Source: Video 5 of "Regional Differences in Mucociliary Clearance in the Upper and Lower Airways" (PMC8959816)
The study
The authors track fluorescent beads carried by cilia and mucus in the nasal passage and trachea of freshly killed mice, with some comparison experiments in rabbits.

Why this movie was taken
The rabbit trachea is anatomically similar to the mouse's but much larger, so the wall (cartilage region) and the posterior membrane (dorsal strip over the trachealis muscle) can be viewed in one preparation. Fluorescent 200 nm beads were aerosolized through a slit in the ventral wall, several minutes before filming. Bright signal is beads; single beads are too small to resolve, so visible spots are clumps. Greyscale, one panel. The dashed yellow line separates tracheal wall (labelled, above) from posterior membrane (labelled, below). Out-of-focus cut cartilage edges of the ventral wall lie at the top edge. Scale bar 500 µm. No clock is printed; frame interval, playback speed and which side is headward are not stated. Many frames are repeats, and the last is black apart from remnants of the overlay.

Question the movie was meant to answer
Do beads move on the wall and on the posterior membrane, and if so, in what pattern, direction and relative speed?

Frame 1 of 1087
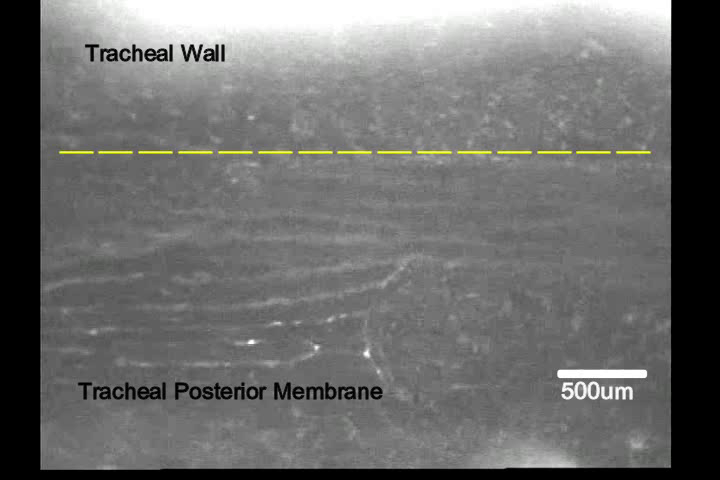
The lining of the rabbit trachea is a self-cleaning epithelium: ciliated cells beat in coordinated waves through a thin watery layer, while secretory cells supply the mucins that trap inhaled particles. Together they normally carry this load toward the larynx to be swallowed. Cilia run on ATP made in their own cells, so they can keep beating for a while after death without breathing, cough or blood flow. The 200 nm beads stand in for inhaled particles, and the test is whether the epithelium over cartilage and that over the trachealis muscle carry them alike.

Several minutes after the aerosol landed, the two regions already hold beads differently. The wall carries scattered faint clumps with little alignment, whereas on part of the posterior membrane the beads lie in long, thin lines roughly parallel to the tracheal axis, with a few bright clumps on or near them. Some lines bend obliquely near mid-field, and beyond that bend the membrane looks more speckled. Probably the beads have been gathered into mucus strands or along converging cilia-driven streams, though surface folds or uneven deposition could also line them up. A still frame cannot show whether either region is moving, or which way.

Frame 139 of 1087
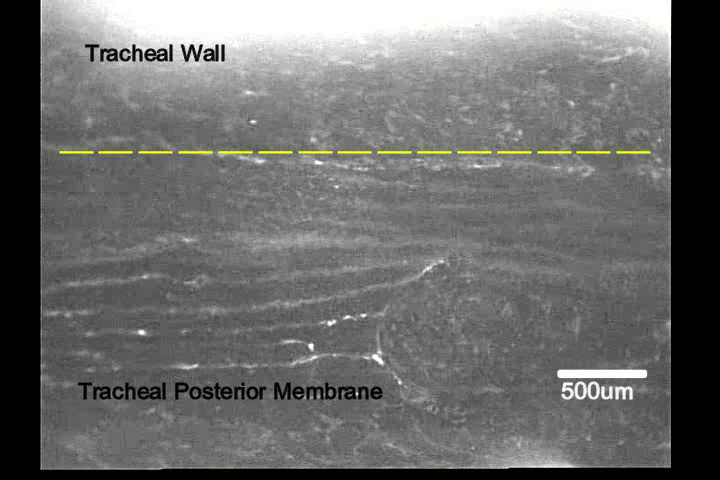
Cilia are still driving transport after death, faster on the posterior membrane than on the nearby wall. On the membrane, several clumps travel the same way along the axis: one just inside the border steadily covers roughly 590 µm, while others on the bead lines cover about 250–350 µm. These lines are therefore active streams, not beads merely lying in static folds, although longitudinal folds could still be guiding them. Over cartilage, one clump barely shifts, while another creeps about 100 µm forward and obliquely toward the membrane.

A new beaded line gathers just on the membrane side of the border, consistent with slow wall flow feeding a faster longitudinal stream, although sharper focus probably exaggerates its brightening. Local differences in ciliary beat direction or mucus drag could produce this.

The oblique bend noted earlier is the edge of a rounded, speckled patch. One clump reaches this edge, which itself creeps forward only about 70 µm, and the speckle inside, once it comes into focus, does not move along the axis. The patch may therefore be mucus stuck to the surface, or epithelium whose cilia transport poorly. Whether this direction is headward remains unknown.

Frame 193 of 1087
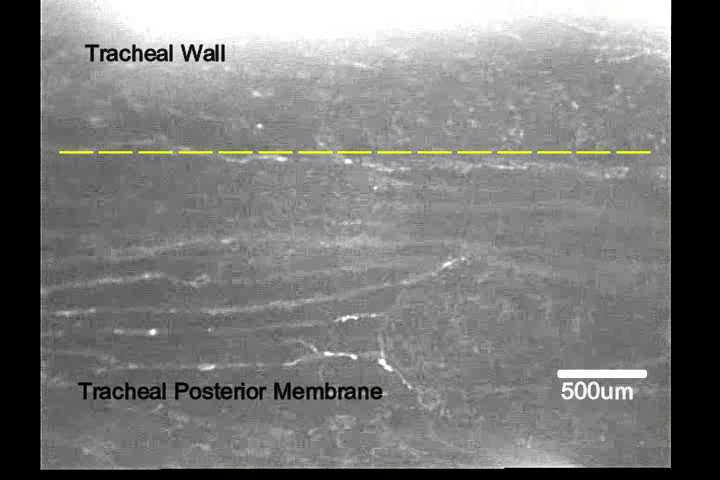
Ciliary transport continues at a nearly unchanged pace, so the beating cells still have enough energy. Speed varies sharply across the epithelium: clumps on the membrane side of the border advance about 75–220 µm, while those over cartilage move only about 10–50 µm, again partly toward the membrane. Farther onto the membrane most clumps cover roughly 60–120 µm, but one between the border stream and the speckled patch covers about 220 µm, as much as anything beside the border. The membrane therefore carries fast lanes next to slow ones, some only modestly outpacing the wall.

Deeper on the membrane, a clump on a short side strand joins a neighbouring bead line, directly showing that streams converge. At the rounded patch, the streams appear to part: one bead line's tip advances past its border-facing side, while a slower clump creeps about 50 µm along its edge away from the border. The speckle within the patch stays where it is, with no circulation to support a swirl. This favours mucus stuck to the surface, or a zone of absent, weak or misdirected ciliary drive, with moving mucus diverted around it.

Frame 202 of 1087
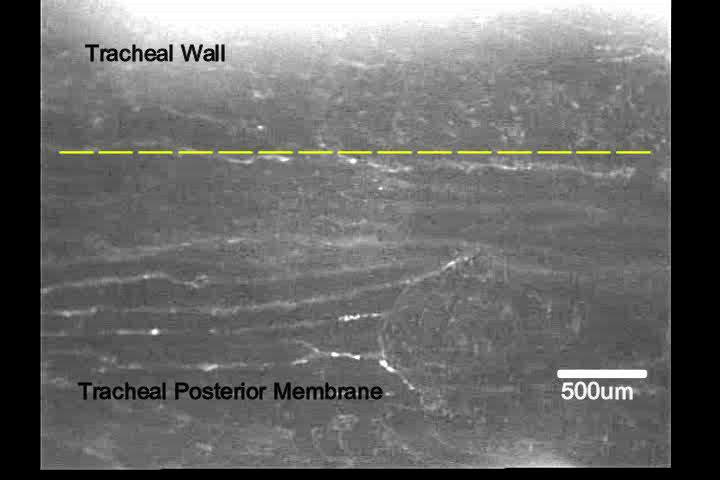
Mucociliary transport simply continues over this short interval, with the same direction and the same uneven speeds, so there is no sign that the cilia are running down. Clumps in the border stream and the bead-line tip beside the patch advance about 20–30 µm, and a distinct clump deeper on the membrane moves about 10 µm. The clearest wall clump shifts only about 10 µm, near the limit of what can be measured here.

At the rounded patch, the clump on its edge hardly moves while beads in the converging line behind it advance roughly 25–40 µm and close the gap. Cilia upstream are therefore still delivering material to an obstacle, and the bead line near the patch's border-facing side keeps slipping past. The speckle inside the patch holds still, which fits mucus stuck to the surface or weak, absent or misdirected cilia beneath, rather than a slowly drifting raft. The rim looks clearer mostly because the image is sharper, so I would not infer new accumulation there.

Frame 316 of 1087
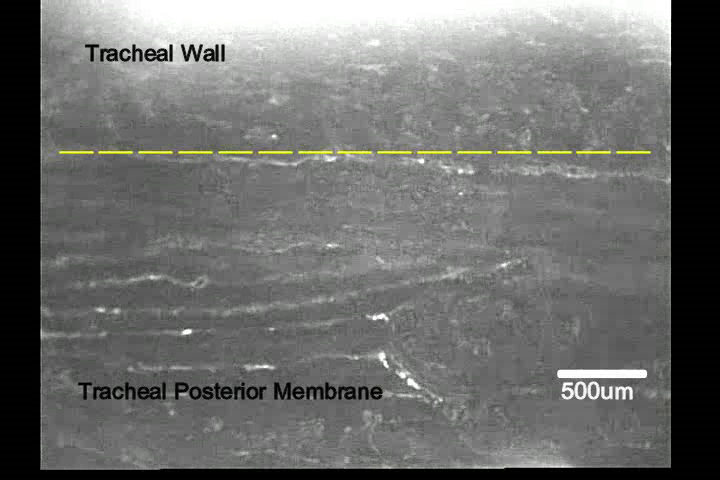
Cilia keep driving the membrane streams at an undiminished pace, and these streams now run into the slow patch and deform against it. In one short row of beads, the rear advances about 150 µm but the front only about 40 µm, so the row shortens by nearly half. Nearby, incoming clumps slow at the rim, turn sharply away from the border and pile up close together. The clump already on the rim has slid about 200 µm along it; its apparent stall earlier mostly reflected the short interval. The patch therefore acts as an obstacle with a bypass on each side, as a bead line on its border-facing side also keeps advancing. Its own speckle does not travel, so it is probably adherent mucus or a surface with weak, absent or misaligned ciliary drive.

Elsewhere, border-stream clumps cover about 240–450 µm, and a clump between that stream and the patch about 550 µm, so the fastest lane is not always the one beside the border. A wall clump makes about 85 µm, still drifting toward the membrane. A hooked strand on the membrane barely moves, perhaps locally tethered, so even this faster epithelium clears unevenly.

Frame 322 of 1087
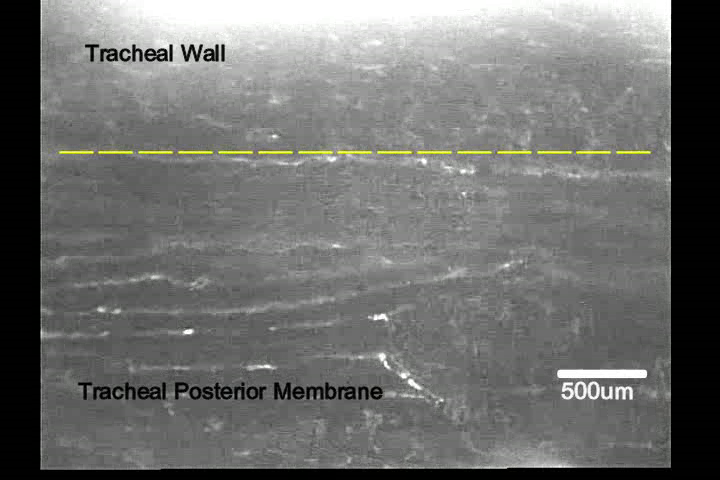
Mucociliary transport carries on with no visible change in pattern, though this interval is too short to test whether the cilia are slowing. Membrane clumps still edge forward along the axis: those in the border stream advance by roughly 10–15 µm, one midway between that stream and the slow patch by about 20–25 µm, and a deeper one by about 10 µm. The clearest wall clump makes no measurable move, as expected from its earlier creep over so few frames, so this does not show that cilia over cartilage have stopped.

The beads piled against the slow patch hold essentially the same bent row, so the obstacle has neither given way nor been cleared. The fine speckle on the wall and the hooked strand look fainter, but the image has softened overall, so I would not read this as bead removal.

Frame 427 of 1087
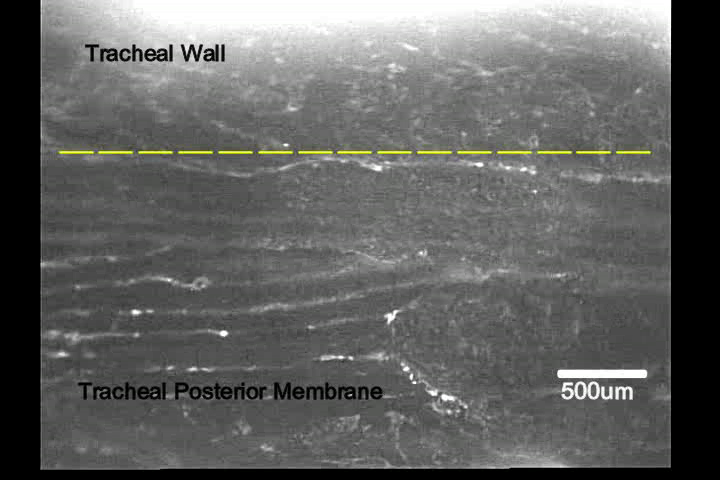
Cilia still carry beads along the membrane at roughly the earlier pace. Border-stream clumps advance about 260–340 µm, against about 80 µm for the wall clump, which has now drifted almost to the border. That supports slow wall flow feeding the membrane. The clump between border stream and slow patch remains the fastest, covering about 500 µm.

At the patch, flow now divides more plainly. The clump at its leading rim advances only about 30–50 µm and becomes forked, with one arm drawn toward the border-facing bypass, as expected near a point where streams part. On that side, the bead line's tip moves about 300 µm and bends back toward the axis; on the other, piled beads slide along the rim. The speckle inside the patch still has not moved along the axis, so adherent mucus, or a surface with weak, absent or misaligned ciliary drive, fits better than a drifting raft.

The hooked strand stays in place and its head closes into a small ring while clumps in nearby streams pass, strengthening the case for a local tether.

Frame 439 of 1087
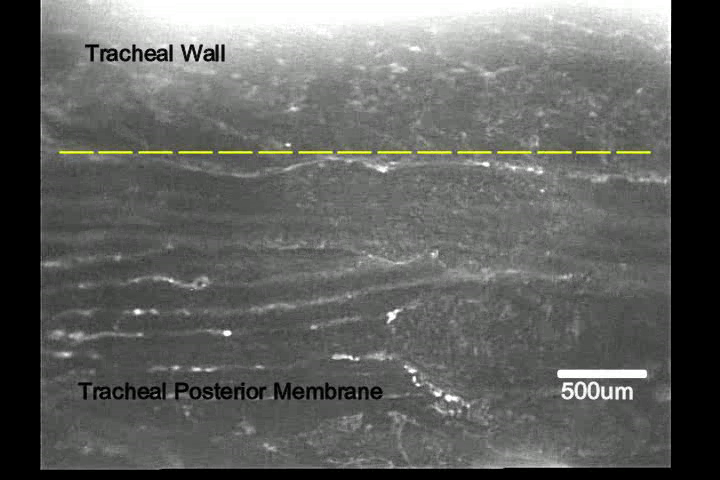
Mucociliary transport continues with the same pattern, and over this short stretch the cilia show no sign of weakening. Clumps in the border stream advance by about 30–35 µm, while the one between that stream and the slow patch covers about 65 µm, so it is still moving faster than the border stream. The wall clump creeps only about 10 µm, close to the measurement limit, and remains at the border.

At the patch, the forked clump on the leading rim hardly moves, while an incoming row of beads closes in from behind. The row's rear gains roughly 65 µm and its front about half that, so the row is compressed as it meets resistance. Beads already pushed onto the rim keep sliding about 20–30 µm along it, away from the border. Cilia upstream therefore still push material around the obstacle rather than through it. The patch's own speckle stays put, as expected of adherent mucus or of weak, absent or misaligned ciliary drive there.

The hook of the curled strand stays put, consistent with a local tether.

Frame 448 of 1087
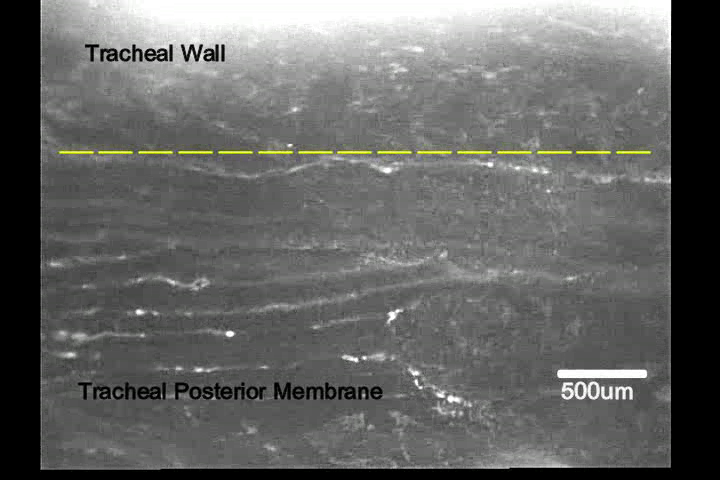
Cilia keep moving beads in the same direction with no sign of slowing, and the spread of speeds within the membrane is as notable as the difference from the wall. Clumps in the border stream advance about 25–35 µm and the one between that stream and the slow patch about 50 µm. Deeper clumps behind the patch gain only about 10–15 µm, hardly more than the wall clump's roughly 10 µm, which is near the measurement limit. The membrane therefore holds fast lanes beside sluggish ones, probably because mucus load or ciliary drive varies locally.

At the patch, the incoming row shortens further: its rear gains about 55 µm while its front gains only 10–15 µm. The forked clump on the rim barely moves, and the piled beads slide slightly farther around it. Cilia are still pressing mucus against a resistant obstacle, though this does not separate a thick raft from weak cilia beneath. The hooked strand remains held in place.

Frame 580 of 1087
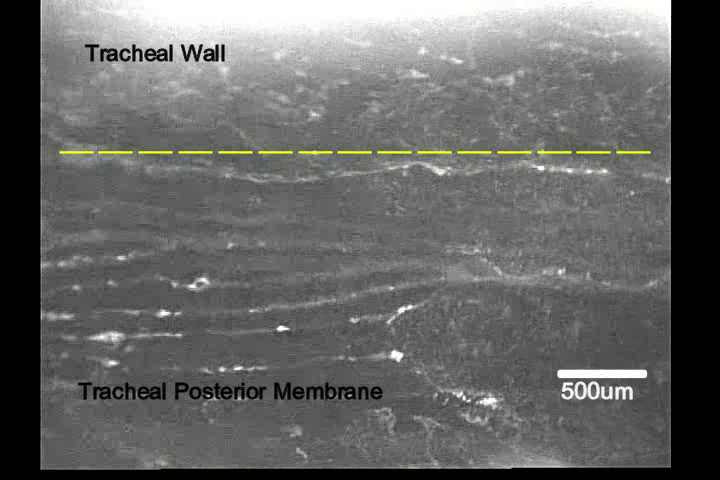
Cilia sustain their earlier pace, and the membrane's mucus is being reshaped by unequal flow. At the slow patch, the incoming row of beads collapses from roughly 280 µm to a compact clump about 80 µm long, which then only creeps at the rim. Beads piled ahead of it slide on by about 200 µm, opening a gap. On the border-facing side, the forked clump is drawn into an oblique streak along the rim, as expected where streams part around an obstacle. The patch's interior still does not move, so adherent mucus and a surface with weak, absent or misaligned ciliary drive both remain possible.

The clump between border stream and patch covers about 680 µm and joins the bypass, trailing a bent strand, against about 300 µm in the border stream. The border-hugging wall clump gains about 130 µm, more than before, as it reaches the dividing line. One deeper clump also gains about 300 µm, so the lanes upstream of the patch are not uniformly sluggish.

The hooked strand's ring-shaped head stays fixed while its trailing tail shortens up against it, strong support for a tether.

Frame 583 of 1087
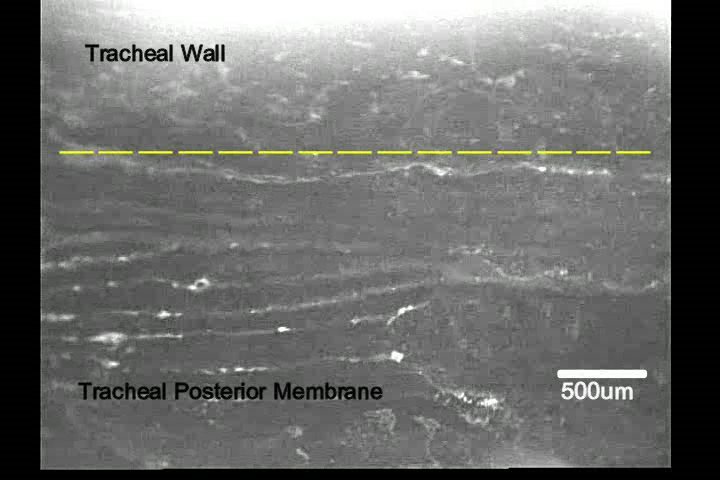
Ciliary transport shows no change in pattern, and with only three frames elapsed, this interval cannot test whether the cilia are tiring. The small shifts that can be followed agree with the earlier speed differences: the bent strand and clump in the bypass beside the slow patch advance roughly 15 µm, while the border-stream clumps move only about 5 µm, near the measurement limit. The wall clumps do not move measurably, which their slow creep would predict and which does not mean that cilia over cartilage have stopped.

At the patch, the compact clump, the oblique streak on the rim and the beads piled farther round it all hold their arrangement, so the obstacle is neither yielding nor being cleared. The closed loop also stays intact. The fine speckle on the patch and wall looks smoother, but this comes with a general loss of image detail and is not evidence that beads have been removed.

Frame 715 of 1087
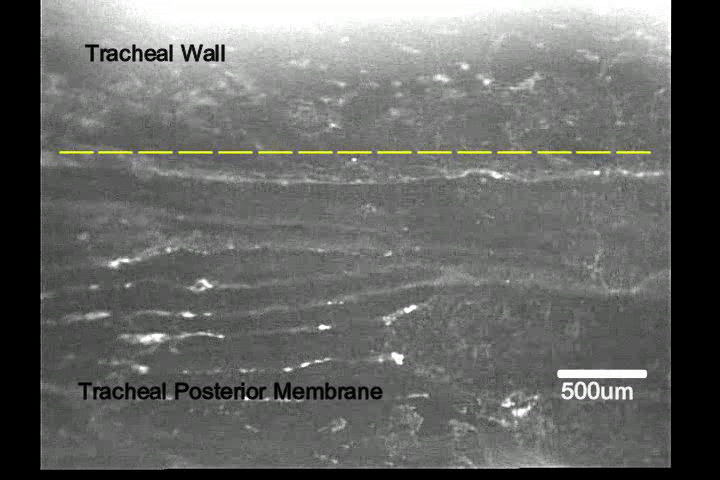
The clearest new evidence for regional drive comes from one clump: after creeping along the wall to the border, it crosses onto the membrane and its pace roughly doubles, covering about 220 µm. A wall clump still over cartilage advances about 110 µm, again obliquely toward the membrane. Slow wall flow therefore does feed the faster epithelium, probably through stronger or better-aligned ciliary drive there, or less mucus drag.

Border-stream clumps keep their earlier pace, about 300 µm, so cilia show no sign of running down. A bead clump midway across the membrane moves roughly 850 µm, while clumps queued behind the tethered loop gain only about 100 µm; the loop stays fixed.

At the slow patch, the compact clump is now essentially stalled as another row closes in by about 350 µm. The streak's tail catches up with its nearly stationary head, while piled beads slide on about 200 µm. Material still accumulates or detours around this resistant region.

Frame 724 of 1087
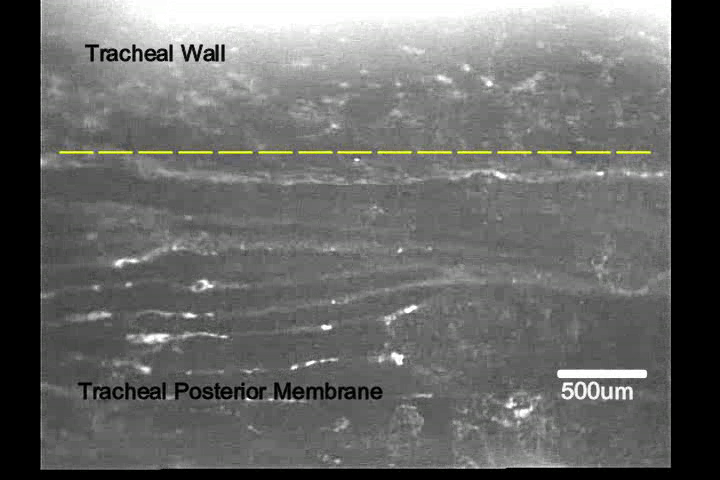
Cilia keep the same direction and roughly the same pace, and the interval is too short to reveal fatigue. What it shows well is how finely transport varies within the membrane. A clump in the border-facing part of the membrane advances about 60 µm, and the long bent strand trailing behind it about 35 µm. Clumps queued behind the tethered loop gain only about 5–10 µm, while a large clump two bead lines deeper moves about 15 µm. The loop itself stays fixed, so drift of the preparation cannot explain these differences. Probably tethered mucus drags on its own lane while nearby lanes slide past, though local ciliary drive may also differ.

Border-stream clumps, including the one that crossed from the wall, advance about 15–20 µm; wall clumps move about 5–10 µm, near the measurement limit.

At the slow patch, the compact clump stays stalled as the incoming row gains about 25–35 µm, while beads piled farther round the rim shift about 10–15 µm. Material still queues or detours there.

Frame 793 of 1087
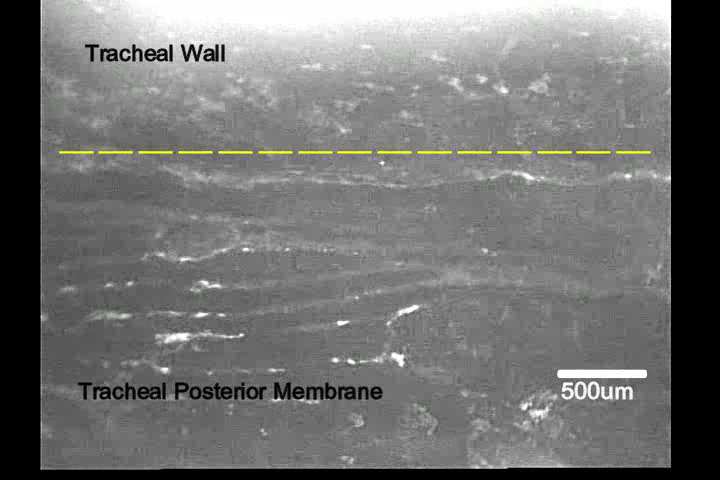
Cilia show no sign of tiring: the fast clump midway across the membrane covers about 480 µm at a steady rate, and border-stream clumps about 160 µm, matching their earlier pace per frame. The clump that crossed from the wall keeps its gain, moving about 150 µm, against about 50–100 µm for clumps still over cartilage.

At the slow patch, the incoming row finally docks: its rear gains about 235 µm and its front reaches the stalled clump, which scarcely moves. The rim streak also holds, while beads farther round slide on by about 100 µm. Ciliary drive behind the patch is therefore intact, and resistance is local.

Mucus strands also deform. The bent strand now clearly borders a thin, bead-speckled sheet; its tail gains about 200 µm and folds into a shallow V, probably because neighbouring lanes pull it unequally. The loop stays put but flattens as the clumps queued behind it crowd closer, consistent with a deformable, tethered mucus strand.

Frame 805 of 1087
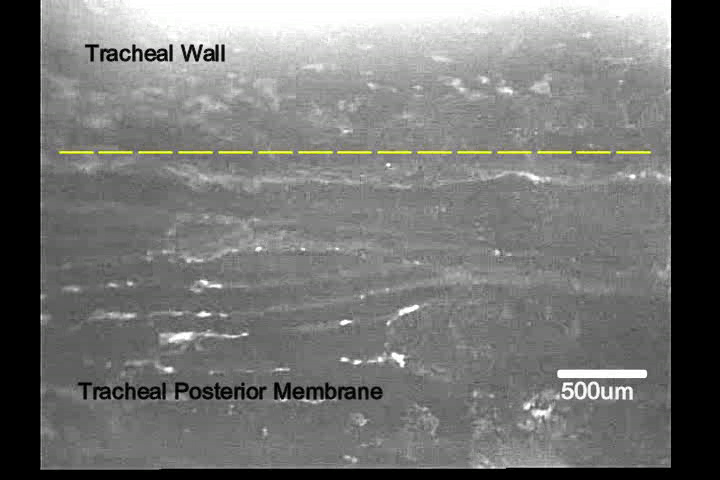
Cilia hold their pace, and the gradient of speeds across the epithelium persists. The fast clump midway across the membrane and a bead clump in the same lane each advance about 65–80 µm. Border-stream clumps move roughly 25–35 µm, as does the clump that crossed from the wall, which is edging deeper into the membrane. Clumps still over cartilage move about 15 µm, close to the measurement limit.

At the slow patch, the docked row now compresses: its rear gains about 55 µm while its front and the rim streak barely move. Cilia behind the obstacle are therefore still pushing, and the beads crowd together rather than break through. That fits a thick or adherent raft, with weak cilia beneath still possible.

The tethered loop and the clumps immediately behind it scarcely shift, yet a clump farther back in that lane closes in by about 30 µm, so the queue tightens. The fainter bent strand probably reflects image softening, not bead loss.

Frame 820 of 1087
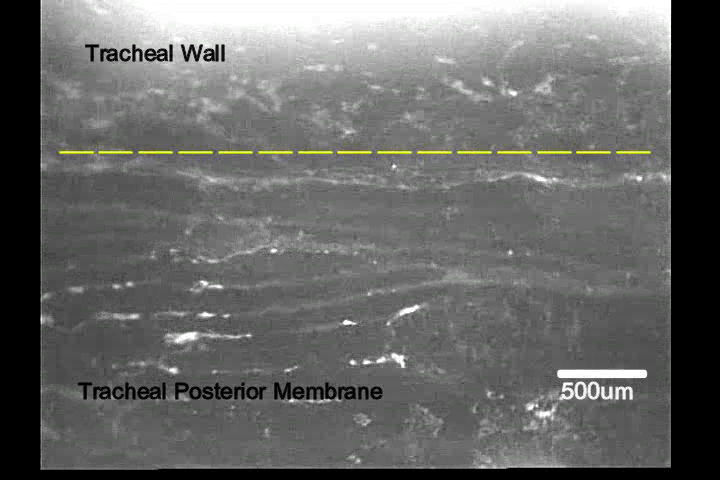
Cilia continue to move mucus in the same direction. The fast clump midway across the membrane and a bead in its lane each advance about 75–80 µm, slightly below their earlier rate per frame. Border-stream clumps, including the one that crossed from the wall, keep their pace at about 35–40 µm, so I would not call this fatigue over so short an interval. Most clumps over cartilage move only about 10–20 µm.

At the slow patch, the docked row's rear gains about 50 µm while its front and the rim streak hold, so the row shortens to under 300 µm. A separate clump approaching the streak creeps only 10–15 µm, whereas beads farther round the patch advance about 30 µm. Ciliary drive therefore keeps packing mucus locally, although a resistant raft and weak cilia beneath remain hard to separate.

The tethered loop stays fixed as clumps farther back close in by about 30 µm. The bent strand is clear again, confirming that its earlier fading was not bead loss.

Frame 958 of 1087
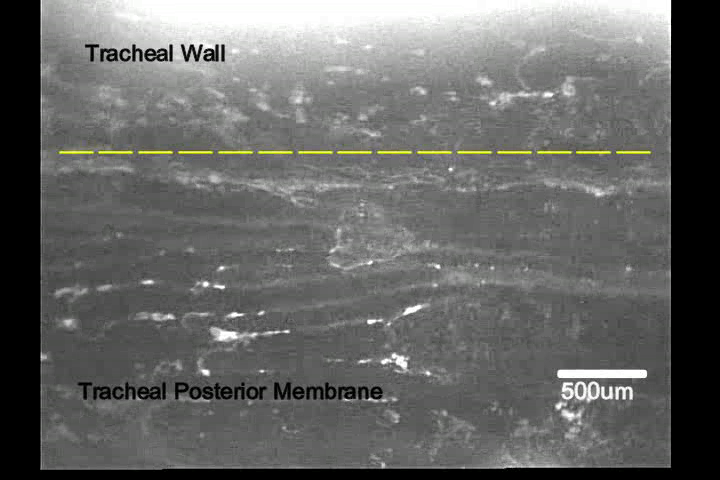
Cilia show no sign of running down: border-stream clumps, including the one that crossed from the wall, advance about 330–350 µm, close to their earlier pace per frame, against roughly 80–190 µm over cartilage.

The fast middle lane is now reshaping mucus. The bent strand is the edge of a thin, bead-speckled sheet. The sheet's rear moves about 650–700 µm and rounds into a U as it shortens along the axis, while a bead at its edge covers about 950 µm and leaves it behind. The sheet therefore travels as a cohesive, deformable raft, probably held together by mucin. An oblique strand between border stream and raft fits shear between lanes of unequal speed.

At the slow patch, the docked row packs into a compact clump, and fresh beads then close in behind by about 400 µm. The rim streak barely shifts as its follower gains about 130 µm. The loop remains tethered while a large clump in a deeper lane passes by about 200 µm.

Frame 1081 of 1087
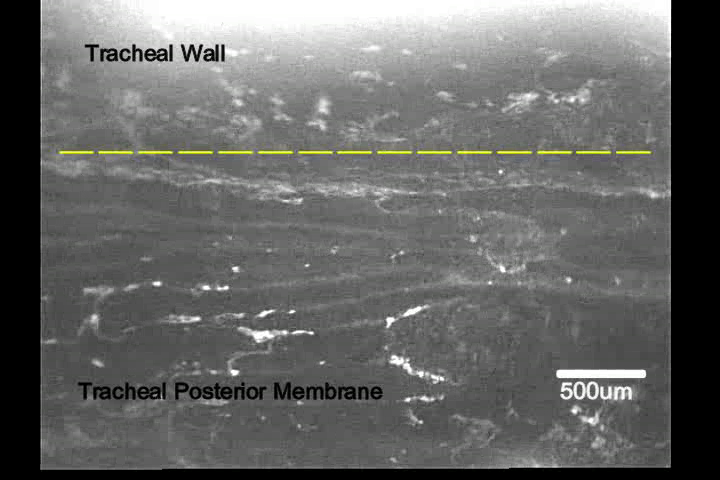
Cilia end the usable recording without visible fatigue. Wall clumps advance about 100–160 µm and border-stream clumps roughly 260–430 µm, while the cohesive sheet in the middle lane travels about 650–950 µm. The sheet's side away from the border gains most and its border-facing side least, and its rounded U narrows toward a V. Probably cross-linked mucin holds it together while neighbouring lanes shear it. Bent strands also stretch between unequal lanes deeper on the membrane.

At the slow patch, the streak's follower joins it early and then stalls. The fresh row packs into the clump, which now spreads along the rim away from the border, its long-stalled beads sliding about 100–200 µm. The sheet passes on the other side, and the speckle inside the patch still does not travel, so resistance stays local; adherent mucus or weak, absent or misaligned ciliary drive remains unresolved. The tethered loop's lane still lags.

Both epithelia therefore carry beads the same way along the axis. The wall is slower and drifts toward the membrane. The membrane is fastest in its middle lane and slower again farther from the border, where speckle beyond the patch moves only about 1.4 µm per frame, not much more than over the wall. Headward direction remains unproven.

